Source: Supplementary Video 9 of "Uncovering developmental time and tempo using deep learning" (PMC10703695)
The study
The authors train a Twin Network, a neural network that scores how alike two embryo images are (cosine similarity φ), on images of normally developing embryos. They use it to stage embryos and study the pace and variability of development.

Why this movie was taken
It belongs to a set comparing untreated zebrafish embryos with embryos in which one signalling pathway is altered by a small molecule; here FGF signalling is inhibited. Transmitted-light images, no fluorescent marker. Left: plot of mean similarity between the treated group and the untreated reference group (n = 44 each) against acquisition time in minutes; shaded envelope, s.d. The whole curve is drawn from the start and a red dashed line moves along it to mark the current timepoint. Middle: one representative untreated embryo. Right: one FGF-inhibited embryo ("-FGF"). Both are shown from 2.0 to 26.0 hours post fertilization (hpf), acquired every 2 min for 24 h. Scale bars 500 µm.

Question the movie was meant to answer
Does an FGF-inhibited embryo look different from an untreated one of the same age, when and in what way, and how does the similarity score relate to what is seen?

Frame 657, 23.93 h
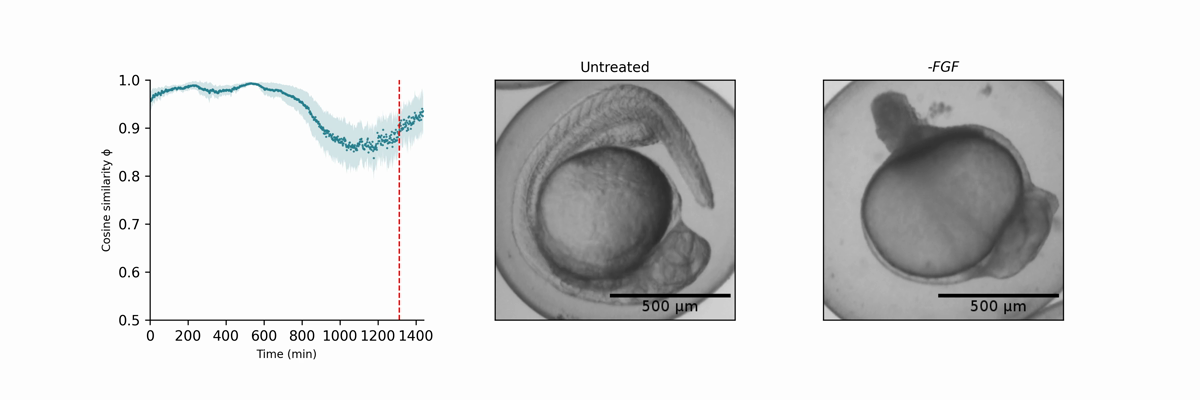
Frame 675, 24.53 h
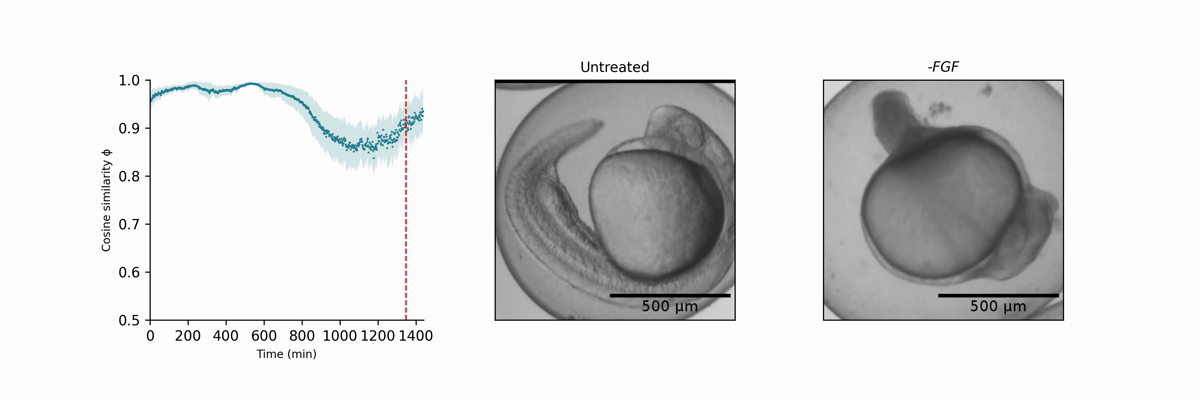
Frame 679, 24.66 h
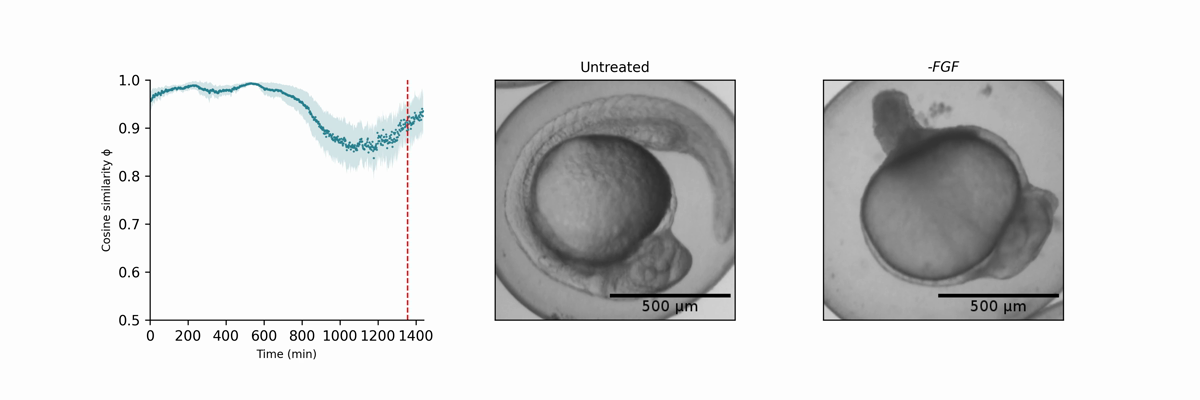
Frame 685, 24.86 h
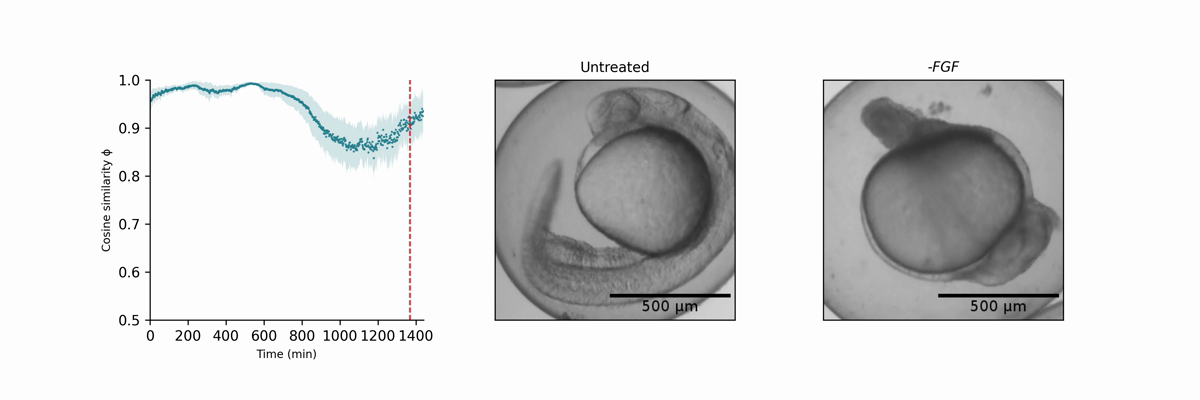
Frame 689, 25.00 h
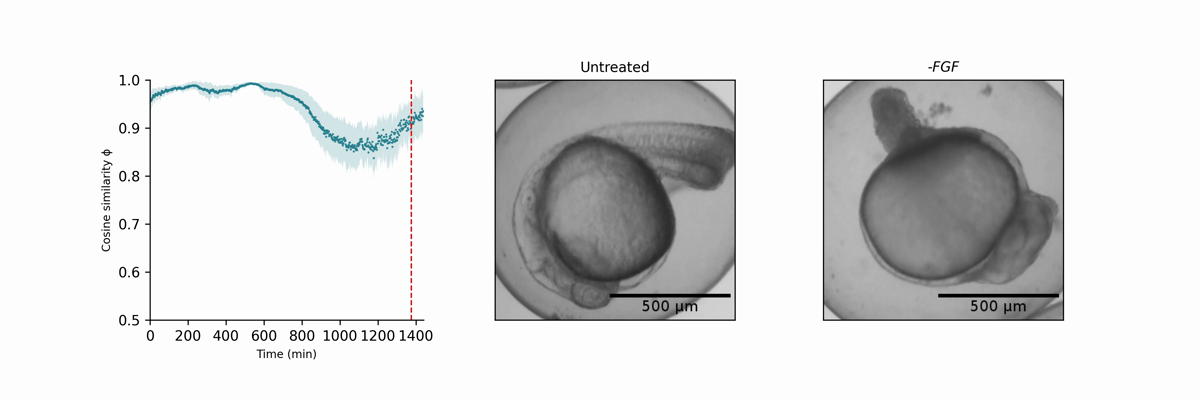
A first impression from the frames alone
A tailless embryo with no visible somites rocks briefly and returns, starting about 23 h. The notes record three events, at about 23.1, 24.1 and 24.8-24.9 h. In each the knob tips, the yolk shifts by roughly 20-30 µm and both return within minutes, while nearby granules and chorion stay put. The sheets show the largest tilt, at 24.86 h, reversed by 25.00 h. A force inside the embryo is therefore more likely than drift. Normal coiling starts near 18 h, so residual muscle or a motor circuit may become active late despite no visible somites. Contraction of the yolk cell or its surface layer is another possible cause. Three events are too few to claim a rhythm.

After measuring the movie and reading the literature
A stunted FGF-blocked fish embryo twitches late
One zebrafish embryo grown with FGF signalling blocked, with only a stump of a tail and no visible muscle blocks, repeatedly bends and springs back after about 23 hours of age; the likeliest but untested cause is the ordinary early "coiling" twitch made by leftover muscle.

What cannot be tested comes first: there is no muscle marker, no blocker, no fast filming and no second FGF-inhibited embryo. The movement is measured; its cause is inferred, for one animal.

With FGF signalling inhibited, this embryo has a head (the paler bulge) and a stump of posterior body (the opaque, lengthening knob), with no somites visible. Does it move itself? Yes. I fitted rotation of knob and yolk in every kept frame. From 17 to 23.1 h they rotate against each other in 0 of 91 frames; after that in 5 of 44, and never together. At 23.13, 24.06 and 24.86 h the knob turns 17°, 19° and 30° while the yolk turns 7-8° the other way; chorion moves under 2 µm and debris under 0.5 µm. Stage movement cannot turn two ends oppositely. Real jolts at 19.92 and 21.65 h carry chorion and embryo together without turning. At 24.80 h, one kept frame before the biggest bend, the stump bends the opposite way by 22°, which the first reader missed.

The likeliest source is the embryo's first motor behaviour, coiling. Normal coils last hundreds of milliseconds, begin near 17 hpf and pair left-right near 24 hpf. Sampling at minutes would make them look slow and rare. Muscle is plausible here: under SU5402, early myogenic expression falls but later adaxial expression is little reduced, through Hedgehog. I give this about 80%.

Several results pull the other way. Onset is hours later than normal coiling, and the untreated panel moves from about 20 h; early twitches of a short stump could be invisible, so a delay is not shown, and the 23.1 h split was chosen after seeing the event. Four of five bends go one way. At 20.65 h the yolk edge alone indents by 29 µm with the stump still, so yolk contraction remains a live rival (10%). Passive buckling of the growing stump is another.

By the same rotation test, the Wnt-inhibited and untreated embryos also move; C5 BMP, Nodal and Shh embryos show none and the disintegrating BMP embryo one frame. These are single embryos, several in drifting fields, so the zeros are weak.

The source paper reports only similarity scores for this group. Twitching at 24 hpf in embryos lacking obvious trunk or tail is already printed, for FGF4 excess. What remains new is its timing and form in one FGF-inhibited embryo: a modest new case of familiar behaviour.

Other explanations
1. Contraction of yolk cell or its surface layer (about 10%). For: frame 559 shows a local yolk indentation, 1 frame, so such movement may occur. Against: late events are near-rigid yolk rotations (fit residual falls from 85-99 to 4-8 in the three main events) with knob counter-rotation, once reversed.
2. Passive mechanics: buckling, elastic release or chorion contact of the lengthening knob (about 7%). For: knob creeps steadily, and late knob rotation is noisier (median 1.7° against 0.14°); bends mostly one way. Against: return by the next kept frame, repeated, one reversal.
3. Heartbeat, epidermis or other contraction (about 2%). Not tested at this sampling.
4. Stage jolt, drift or cropping (<1%). Against: still chorion and debris; true jolts look different.

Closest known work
Nearest: PMC7197714 (opened). Embryos overexpressing Fgf4, "lacking obvious trunk or tail, some contain twitching muscle" at 24 hpf; and SU5402 alone little reduces later adaxial myogenic expression. Same: nearly trunkless, tailless embryos twitch at about 24 hpf. Differs: FGF excess, not loss; no timing.
PMC8492062 (opened): normal coil timing, duration and double coils. Differs: normal bodies.
PMC10250202 EmbryoNet (opened): source dataset; -FGF "causes loss of mesoderm and tail tissue"; no twitch passage found for the words searched.
PMC3917250 dusp27 (abstract only): near-absent coiling with disorganised myofibrils although somites form.
Left as new: the times, sizes and two-sidedness of bending in one FGF-inhibited embryo.

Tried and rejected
Corrected from the first draft: the 0.13 ms exposure belongs to the paper's temperature series, not to these drug-treated images; 110 ms is the value in the dataset's main imaging method. The "no bend before 23 h" statement first rested on an intensity detector; it now rests on rotation fits. The intensity detector flagged 57 C5 frames; rotation test gives 0 and viewing shows mostly gradual surface change. Phase correlation on the knob returned near-zero shifts because the motion is rotation. A fixed-height knob mask missed 633/661. Peaks at 18.7, 19.92, 21.65 and 22.6 h are whole-field movement. No rhythm is claimed.

